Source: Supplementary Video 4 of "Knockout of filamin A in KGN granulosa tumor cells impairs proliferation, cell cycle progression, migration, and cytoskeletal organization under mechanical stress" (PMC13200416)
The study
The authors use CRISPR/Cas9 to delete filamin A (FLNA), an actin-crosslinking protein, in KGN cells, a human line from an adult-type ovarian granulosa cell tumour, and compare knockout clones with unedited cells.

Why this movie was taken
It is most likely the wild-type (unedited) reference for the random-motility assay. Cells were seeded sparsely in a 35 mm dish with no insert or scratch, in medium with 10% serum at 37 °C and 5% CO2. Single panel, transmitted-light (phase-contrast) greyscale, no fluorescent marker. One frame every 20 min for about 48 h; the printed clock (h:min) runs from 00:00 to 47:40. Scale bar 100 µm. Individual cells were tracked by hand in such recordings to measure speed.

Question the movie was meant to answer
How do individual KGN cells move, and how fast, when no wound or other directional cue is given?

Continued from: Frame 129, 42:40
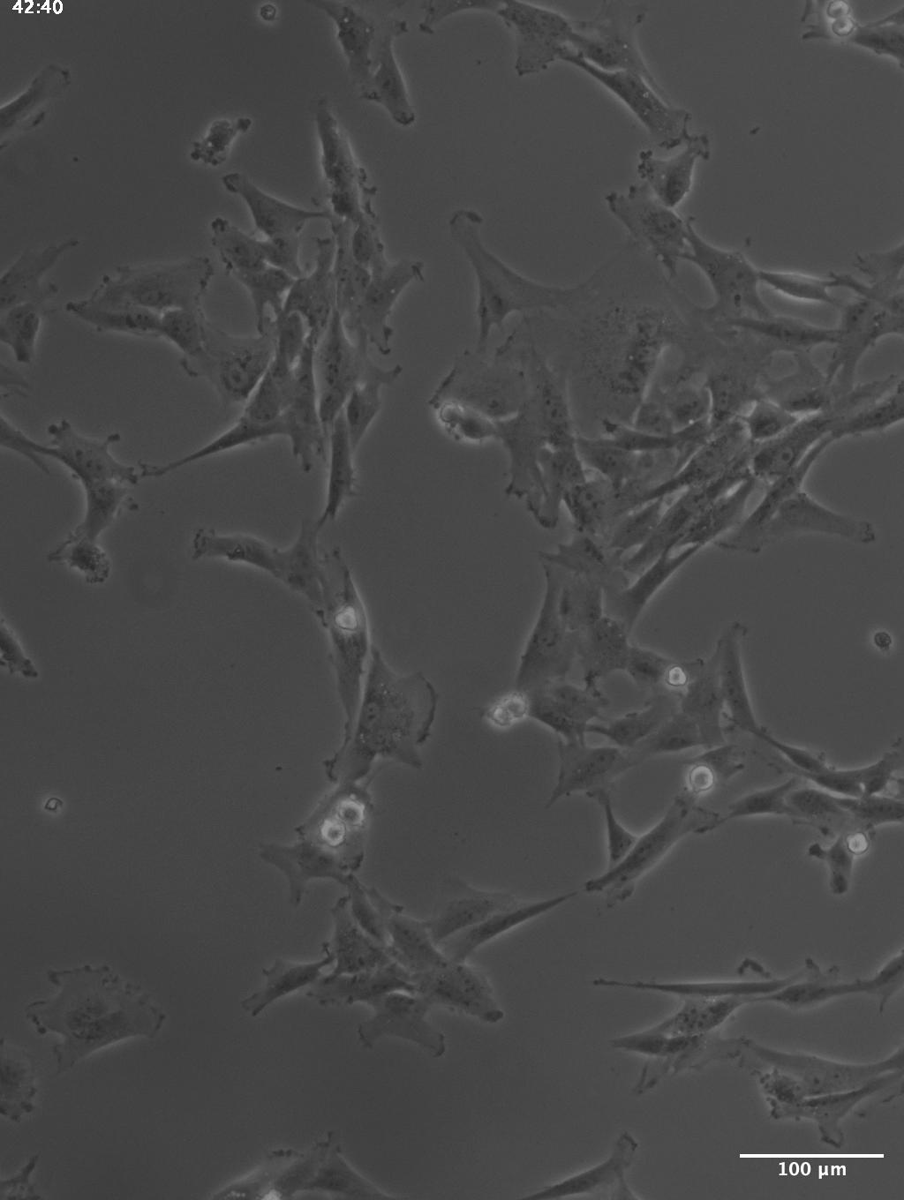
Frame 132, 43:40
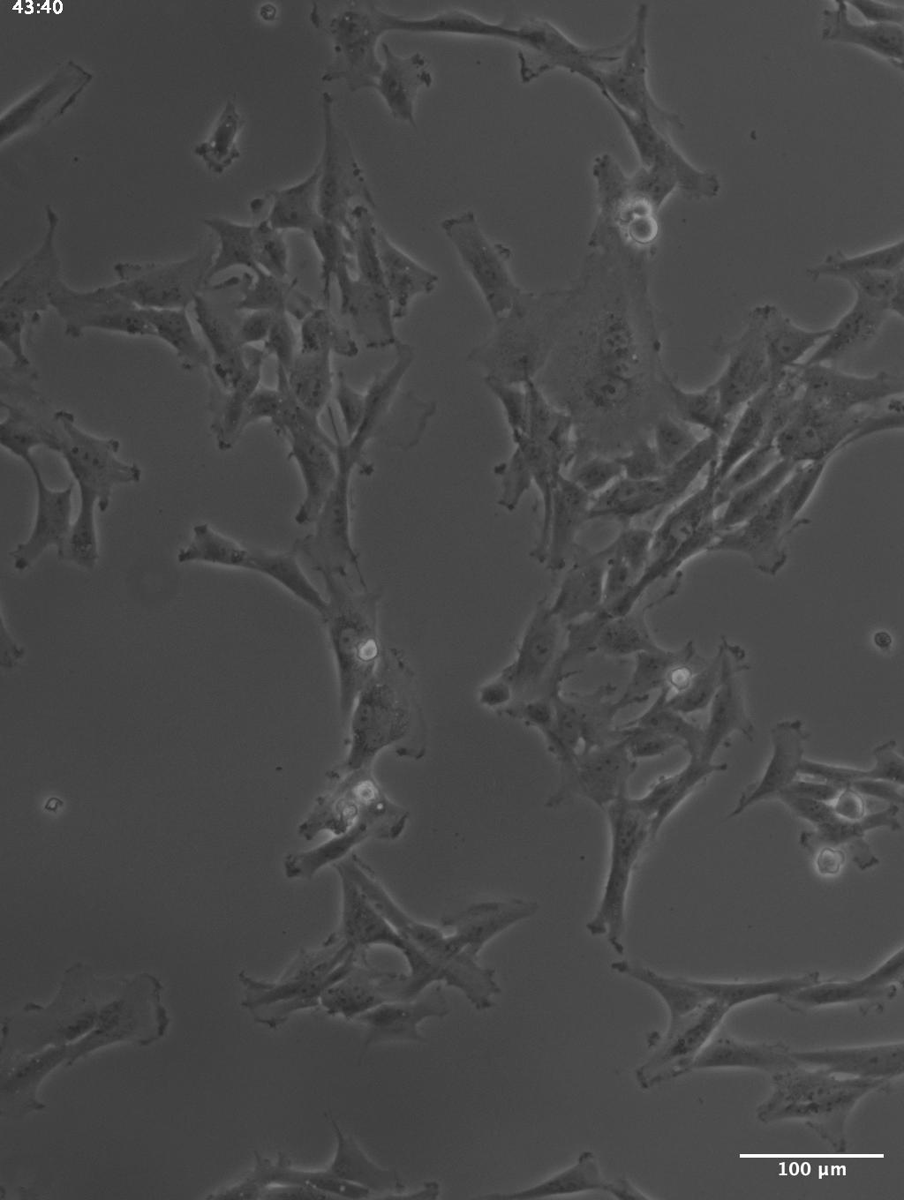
The KGN cells redirect the network again, with broken links often replaced by contacts to different neighbours. The bright, lobed cell flattens at 43:00 and extends a ruffled bar toward its former left-hand partner by 43:20, but by 43:40 only a compact, dark knob remains at the chain's edge. It probably failed to hold adhesion at the tip and contracted before closing the gap. Respreading therefore does not guarantee reconnection, and daughters remain unresolved.

Beside the giant cell, the link to the right cluster opens between 43:00 and 43:20. A smooth, round cell at its end at 43:00 appears to shift toward the upper chain and is irregular and blebbed at 43:20, then doublet-like at 43:40. Mitosis fits this order best, though tension-driven recoil could have moved the cell.

Below, the strand to the lower cluster parts by 43:20, and its freed cell stretches down to the lower-right chain by 43:40. The upper-left group gains firmer links to the mid-left column and the left-edge cells, but an open gap still separates it from the giant cell's cluster.

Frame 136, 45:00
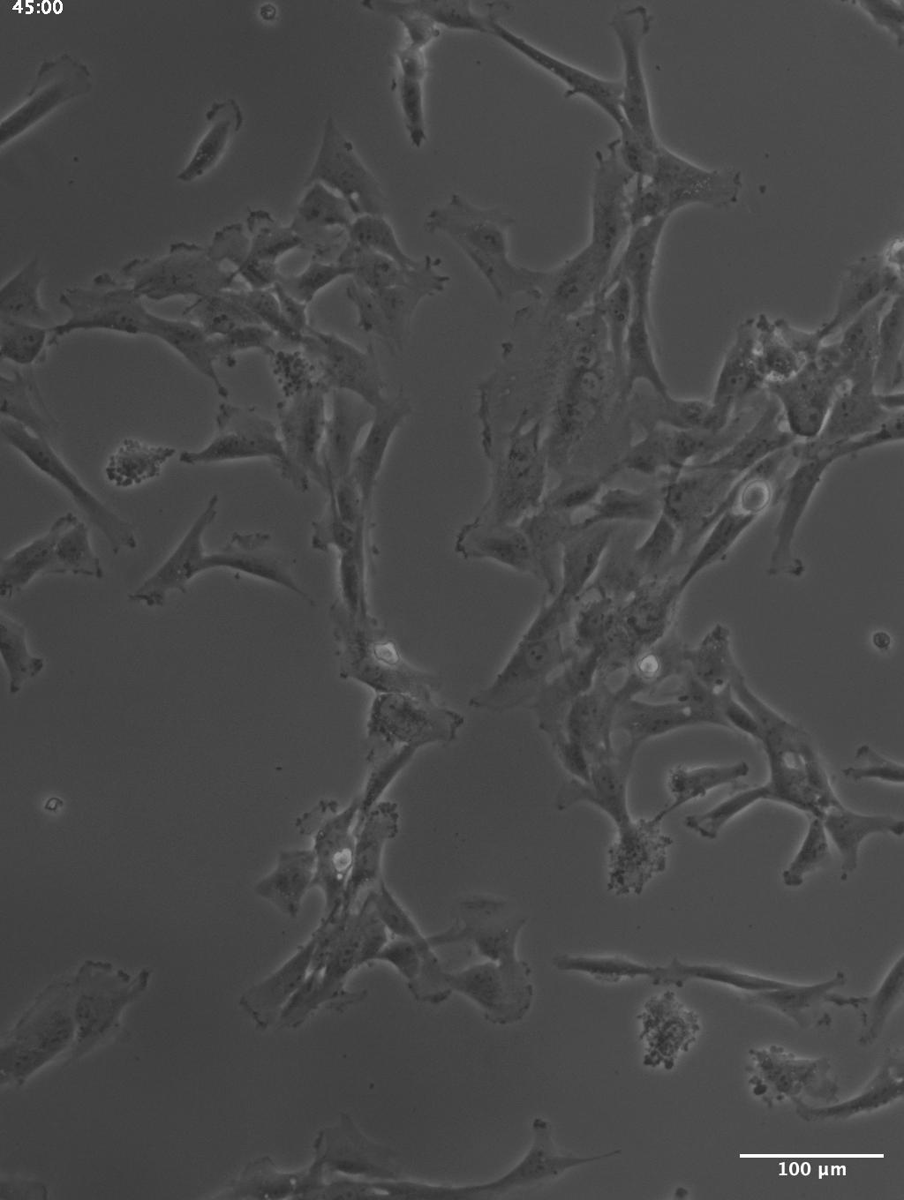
The KGN cells retry failed contacts while their tensed ends contract. The dark knob I read as a failed reconnection re-extends by 44:00 and becomes a tapered fan; by 45:00 its tip nearly meets the granular cell's ruffle, so that contraction was only a pause. The doublet-like cell above the giant cell shrinks at 44:20. By 44:40 long, slim cells occupy its place, and one restores the link to the right cluster by 45:00. Respreading daughters are likely, though neighbours could have moved in.

Elsewhere, the lower-right chain's left end becomes a compact, blebbed cell at 44:20 and stays so through 45:00. The strand foot above shortens by 44:40 and blebs by 45:00, probably as adhesion fails and myosin raises cortical pressure. Blebbing is again reversible beside the giant cell: one cell blebs at 44:00–44:20, then flattens by 44:40. Mid-left, the side arm parts from its chain by 45:00, while cells below knit the column to the lower cluster.

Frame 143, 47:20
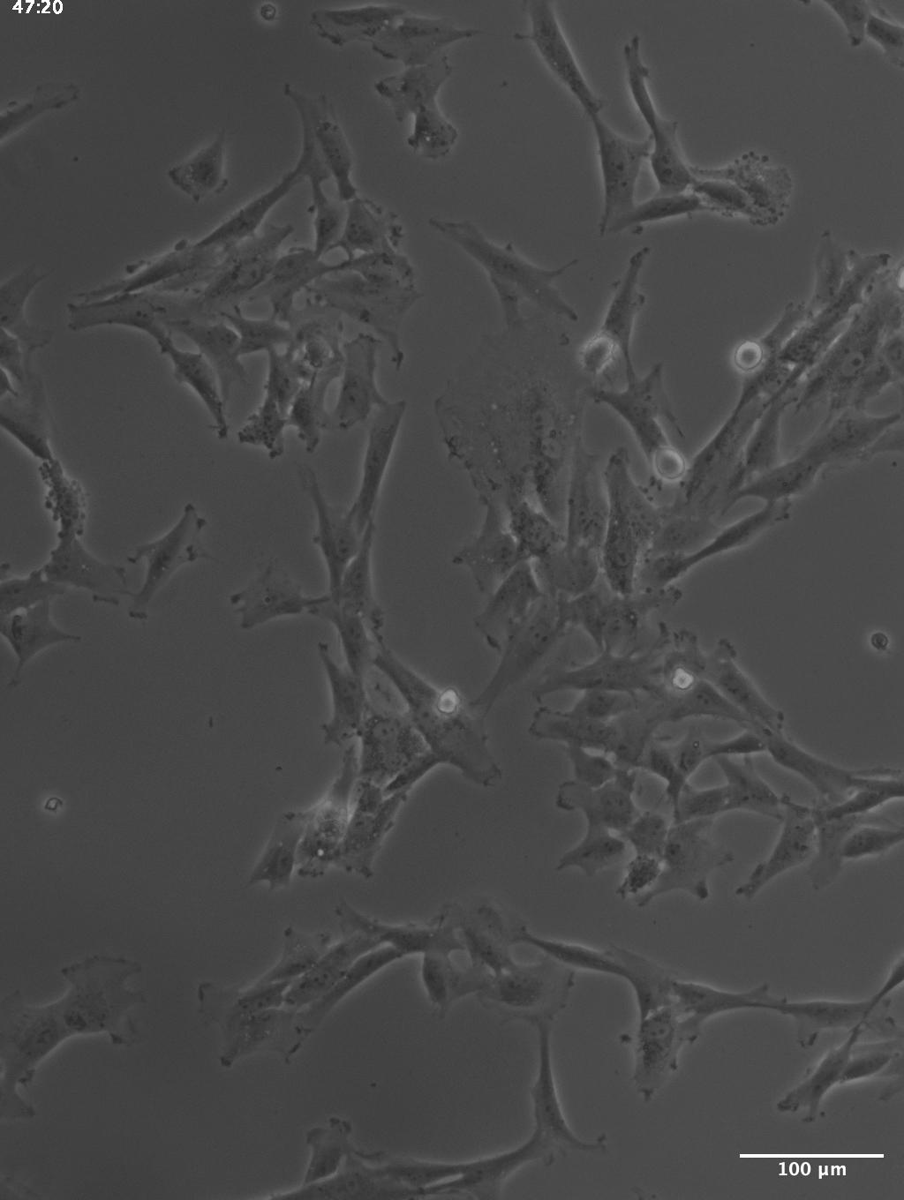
The KGN cells lose two major bridges, and cell rounding follows at one of them. Between 45:00 and 45:20 the lower cluster tears in two: its upper part draws into a compact, blebbed clump still hanging from the column, while its lower part joins the lower-right strand by 45:40–46:00. Stored actomyosin tension probably drove this recoil. The upper chain separates from the giant cell's group by 47:00, while the cells below the break are still spread; only at 47:20 do three cells there and along the right cluster round up, two of them smooth and one still fringed, probably by retraction fibres. The rounding therefore did not visibly cause the break. Mitotic entry is likely for the smooth ones, and lost tension or adhesion might favour rounding in the fringed one.

Two roundings look more complete. A right-cluster sphere shows paired bright profiles at 45:20 and is gone by 45:40; another, beside the column at 46:40, is lobed at 47:00 and flattened by 47:20. Both are probable divisions. Persistent bright bodies ride on moving spread cells and could be loose cells, debris or slow daughters. The blebbed cells below the lower-right strand and near the left edge respread, so their contraction was reversible.

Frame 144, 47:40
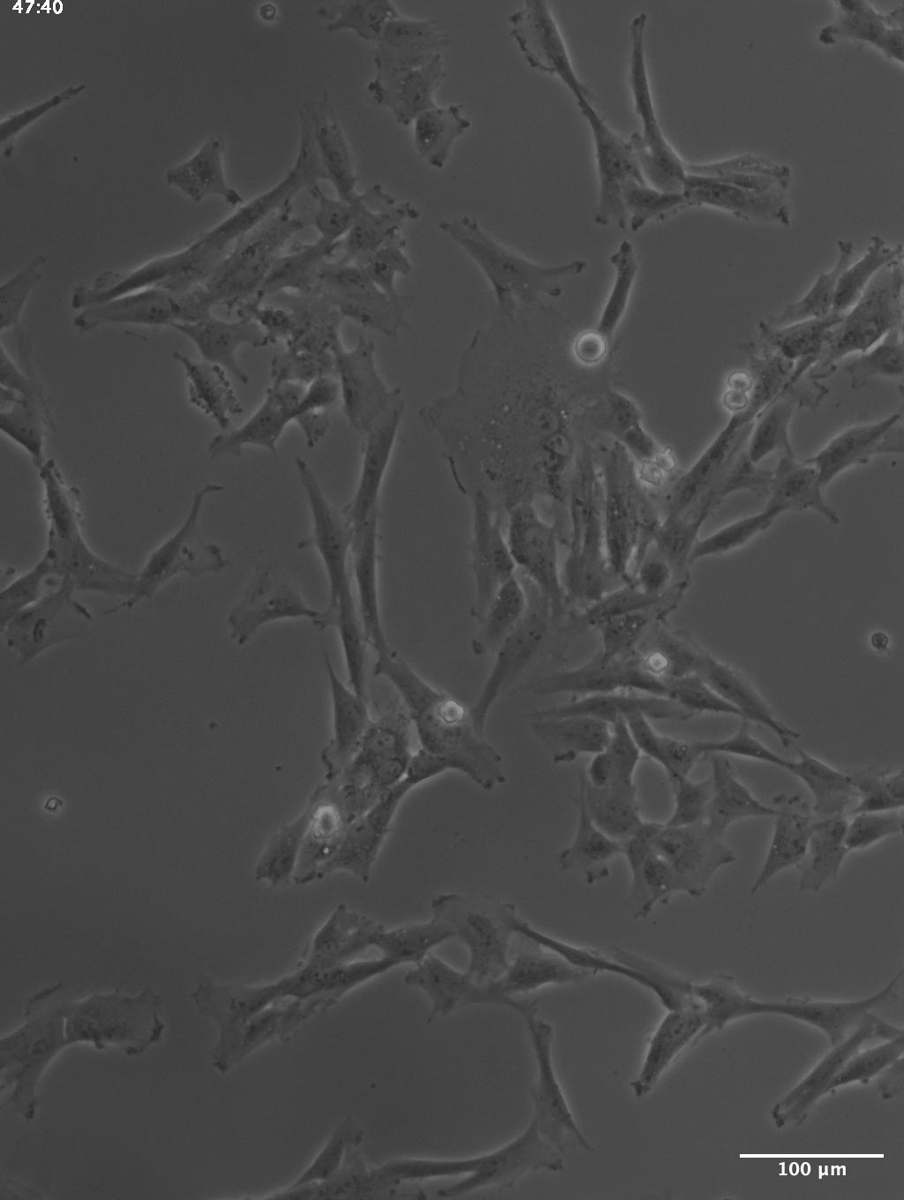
The KGN cells now show three apparent stages of division side by side. The right-cluster sphere becomes two equal, smooth lobes with a deep furrow, among the clearest signs of cleavage so far and presumably driven by an actomyosin ring. The sphere nearest the giant cell's lower group becomes two irregular, blebbed bodies, as expected late in cytokinesis when cortical pressure is high, although blebbing alone remains possible. The third, fringed at 47:20, has rounded into a smooth sphere and may still be entering mitosis. Its upper neighbour remains attached, while the cell below has drawn away.

The giant cell itself stays flat and spread, with a row of nuclei visible in its granular centre, so it is multinucleate rather than simply large. The blebbed fan at the upper-right group gives way to smooth, elongated cells, so blebbing is again reversible.

The recording ends with much local motility but little lasting direction: cells protrude, pull, divide and reattach. Speed still needs systematic tracking, and these frames alone cannot establish genotype.

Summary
KGN cells crawl by coupling protrusion, adhesion and contraction: ruffled fronts advance, and tensed rears recoil. At 00:00 most are separate or in small groups, with no shared axis. Over the first 6 h they repolarise often and gain little ground. By 12 h encounters draw many into branched chains, probably held by weak cell-cell adhesions. From 18 h onward these chains thin, snap and rejoin, as expected when opposing actomyosin pulls exceed junction strength, and single links change within 20–40 min.

Division runs from the start. Probable mitoses round up, become two-lobed and respread within about an hour (01:40–03:00, 12:20–13:00, 22:00–22:40, 31:00–32:00, 38:20–39:00), with clear furrows at 38:40 and 47:40. Some daughters stay blebbed or bright for hours before spreading. Rounding can go with the loss of a link (two cases at 42:00–42:20), but at 47:00 the link parts before its cells round. Cell-covered area rises nearly threefold, although migration across the field edges may contribute. By 47:40 much of the population forms clusters and strands, yet open gaps remain.

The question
Partly. Without a wound, the cells reorient, stall and reverse, with no shared direction; 00:00–12:00 shows this best. In twelve short outline tracks of cells that stayed separate for at least 2 h during that time, the body centre moved along its path at about 20 µm/h (range 10–34), while net displacement was only about a fifth of path length. The lone spindle cell covered about 125 µm of path in 6 h and netted about 25 µm. Part of this path is shape change, and the sample favours cells that met no neighbour, so it is a rough guide, not a population mean. The fastest shifts I measured are recoil: a process end drew in by about 90 µm between 18 and 20 h, and a column's trailing part by about 125 µm between 28:40 and 29:40. After about 12 h contacts, pulling and division increasingly shape movement, so the later frames no longer test solitary motility.

The genotype is not printed. The order of the files and the list of videos make this the wild-type recording. Sampled frames of the two other random-motility movies show long, thin trailing tails that are rarer here, which fits, since filamin A-null neutrophils fail to retract their tails (PMC3808352); this is suggestive only.

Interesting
First, the cells build strands under tension while open substrate remains, instead of dispersing evenly. Contact may capture cells and align their traction. I am confident of the pattern, not the cause. Cadherin blockade with traction force microscopy, across seeding densities, would test it.

Second, compact, heavily blebbed cells repeatedly respread, some soon after probable division (12:40–16:20, 34:00–35:20, 44:00–44:40). If these are wild type, transient blebbing is part of their baseline and should not be read as a filamin A defect by itself; in sampled frames it was not obviously commoner in the other two movies. Reversibility is clear, genotype is not. Myosin inhibition, a live membrane-cortex reporter and matched knockout counts would help.

Third, there are at least two giant cells. The first leaves the field by 11:40. The second enters from the top, shows at least three nuclei in its granular centre from 43:00 and moves that centre about 160 µm between 37:00 and 47:40, carried among or pulling on its neighbours, without a visible division. Multinucleate giant cells are known in tumour-derived lines (PMC5923373). I am confident that it is multinucleate and unsure how it arose; failed cytokinesis and fusion are both possible. A live nuclear marker with lineage tracking would decide.

